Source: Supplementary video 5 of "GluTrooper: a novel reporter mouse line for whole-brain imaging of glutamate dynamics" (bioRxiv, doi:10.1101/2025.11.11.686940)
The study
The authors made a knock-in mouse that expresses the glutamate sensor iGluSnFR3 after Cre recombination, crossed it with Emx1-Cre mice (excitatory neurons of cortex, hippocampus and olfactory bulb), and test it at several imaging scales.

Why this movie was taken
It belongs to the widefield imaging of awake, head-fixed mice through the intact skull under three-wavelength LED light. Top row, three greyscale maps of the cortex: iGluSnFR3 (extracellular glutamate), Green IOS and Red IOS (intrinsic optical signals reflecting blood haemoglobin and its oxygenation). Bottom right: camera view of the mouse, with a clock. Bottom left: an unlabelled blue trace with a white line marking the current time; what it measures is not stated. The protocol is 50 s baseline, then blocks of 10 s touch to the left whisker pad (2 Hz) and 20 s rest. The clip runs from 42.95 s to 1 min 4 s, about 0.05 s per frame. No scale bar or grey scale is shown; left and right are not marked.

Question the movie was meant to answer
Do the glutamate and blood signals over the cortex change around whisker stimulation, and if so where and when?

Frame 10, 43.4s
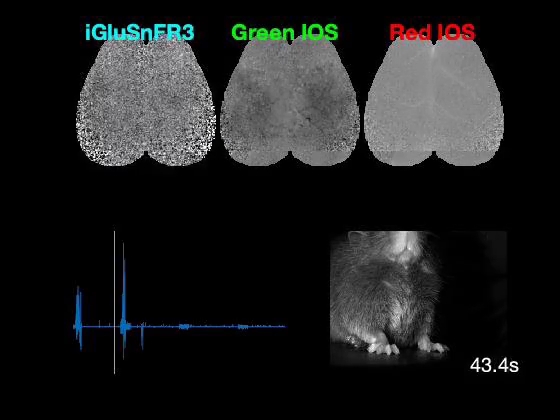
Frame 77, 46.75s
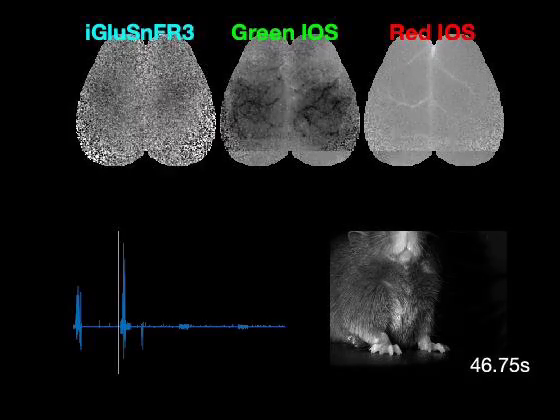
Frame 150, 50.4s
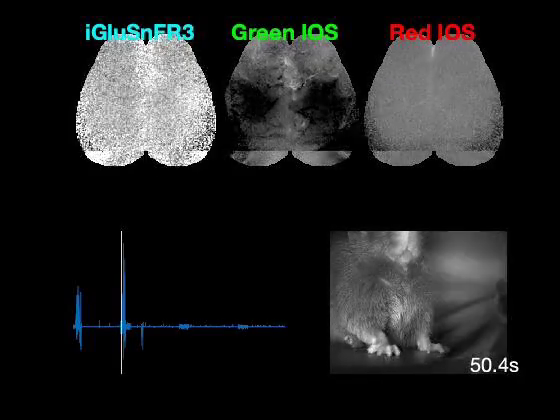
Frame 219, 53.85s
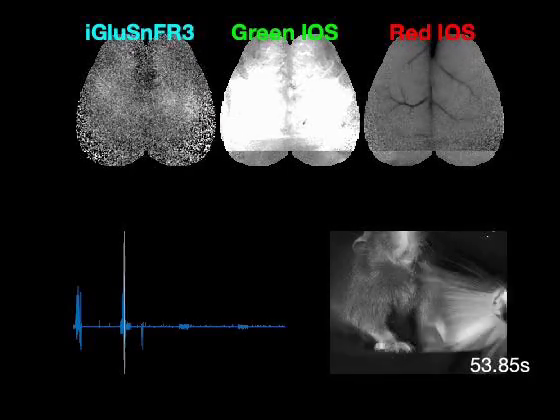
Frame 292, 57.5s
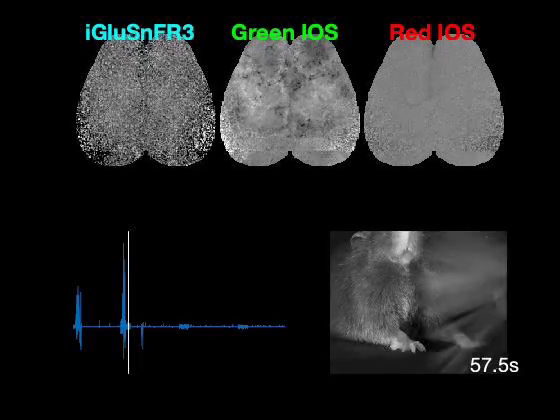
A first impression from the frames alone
This first touch block may be an atypical startle or novelty response. Seen: the cursor shows that the largest burst in the unlabelled trace falls in this touch block, when the mouse also visibly moves. Every later burst in the trace is much smaller, although the protocol says touch blocks repeat. Inference: the trace probably reports movement, and the mouse reacts strongly only to the first block. The bilateral glutamate rise and the large blood surge would then be mostly arousal or movement specific to the first touch, and only the compact lateral focus would be the typical touch response.

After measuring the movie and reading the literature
One whisker-brushing block coincided with walking
In one of three whisker-touch blocks visible in a movement trace, the mouse walked for about four seconds while both halves of its cortex showed a large glutamate and blood response, but the brain maps of the other blocks are not shown, so it is unknown whether walking or being first made the response large.

The deciding test cannot be run: no cortical map from a later block of this session is available (0 of 3 other movies opened). What follows concerns one block in one mouse.

The observation holds. The cursor maps the trace onto about 0-221 s. Of three stimulus-length bands, one, the filmed block, carries a large burst (51.3-54.9 s); the two later bands are about 3% as tall. But two other large deflections, at 0-10 s and 71-73 s, occur without a touch band, so large movement is not specific to touch.

The camera shows the mouse nearly still until brushing begins at 49.65 s, a clear change of paw pose at 50.5 s, walking until about 55 s, and then still paws although brushing continues to 59.7 s. When the paws stop, the trace falls to a ripple like that of the later bands. I infer that it reports platform movement and that the mouse did not walk in those later bands.

In cortex, glutamate rises in two symmetric medial foci, reaching 61/67 grey levels at 50.5-52 s and 11/7 once the paws stop under continued brushing. Green IOS saturates during walking and is near baseline by about 58 s. Movement is a reasonable contributor, and three small fidgets before the brush were each followed by a brief glutamate rise. Several results count against movement as the cause. Glutamate is strongly up at 49.90-49.95 s, before the pose break; it falls while paw motion peaks; fidgets gave no consistent Green rise; and stopping is confounded with adaptation. I therefore favour a fast bilateral onset response enlarged or prolonged by walking (about 60%).

The idea of a typical lateral touch focus is not supported as a sustained response: the right-minus-left excess in the paper's S1 position appears only during walking (+15.3) and is -5.6 when the paws are still. A small brush-locked right-sided component remains, but it is not confined to S1 and may include brush light.

The paper's average has the same brief course, and both blocks in its example trace show blood responses, the second at least as large. That argues against a general first-block effect, though animal and block order are not given. Walking and the blue trace are not discussed in the passages read; Fig. 3 is a different experiment.

That movement enlarges whisker-evoked blood responses is known (PMC9010417), as is stimulus-evoked movement (PMC8802326). What remains is one glutamate example, and a practical note: the illustrative block contains walking, and the trace's block spacing (about 60 s) differs from the Methods. Startle or novelty is about 25%, untested.

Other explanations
1) Ordinary onset response with adaptation, present in every block; walking incidental. For: glutamate leads stepping. The paper's average has the same brief shape (Fig. 4E, glutamate peak 0.56 s, HbO 2.83 s, near baseline by about 7 s). In Fig. 4B 2 of 2 plotted blocks show clear HbO/HbR swings, the second at least as large as the first. Against: symmetric foci medial to the paper's S1 box. About 40% as the main cause; overlaps with the favoured mixture.
2) Spontaneous walking that happened to fall here. For: 2 of 3 large trace deflections have no touch band. Against: stepping began within about 1 s of brush onset after more than 6 s of near-stillness. About 10%.
3) Brush light or motion artefact in the glutamate map. For: the cerebellum (no Emx1 expression) oscillates with the brush by 9 grey levels, and the first 0.9 s is a broad trapezoid rise. Against: the slow cerebellar level stays near 0 at 50.5-52 s while the foci gain over 60. May add to the first 0.9 s; under 10% for the foci.
4) Haemodynamic contamination: glutamate leads Green IOS by about 1 s and falls while Green is saturated; under 10%.

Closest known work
Nearest: PMC9010417 (opened): awake mice, whisker stimulation on a treadmill. Same: locomotion before or during stimulation enlarges the evoked blood response, and spontaneous locomotion gives more global activation. Different: blood signals only, 2 s stimulus. Against evoked walking: it found no significant effect of whisker stimulation on distance travelled; and ranked over whole trials, peaks did not differ with locomotion.
PMC8802326 (opened): guide stating that stimuli can evoke body motion and that movement drives bilaterally symmetric signals. It covers the interpretation.
Search openings only, not opened: PMC13326863 (sound-evoked versus spontaneous movement), PMC7556878 (locomotion and arterial dilation), PMC7376196 (head-fixation stress over days).
Left as new: one example in a glutamate-sensor map, n = 1 block; no new principle.

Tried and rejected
First cursor fit (0.835 px/s) was biased by the trace; replaced. Raw camera differences were dominated by brush light; a displacement script failed; replaced by band-passed correlation.
Glutamate-motion lag correlation in the medial foci (up to 0.88) is not used as proof: both decay over one block.
Touch-focus test, against the first reader's 'typical lateral focus': the slow right-minus-left S1 signal is +15.3 only while walking, but -10.8 at onset and -5.6 in the brush-on, paws-still phase (rest 1.5 s range -7.6 to +7.0). So no sustained contralateral excess survives without walking. A 2.26 Hz brush-locked right-minus-left component does exceed 25 of 25 other frequencies in the still phase in S1 (5.1), lateral (5.6) and limb (5.3) pairs, not in frontal or posterior pairs. It is therefore not specific to the S1 box, and a one-sided brush-light artefact is not excluded (cerebellum 9).
Green IOS saturates, so its peak cannot be measured; it was also already falling from about 45 s, before the brush and without walking.

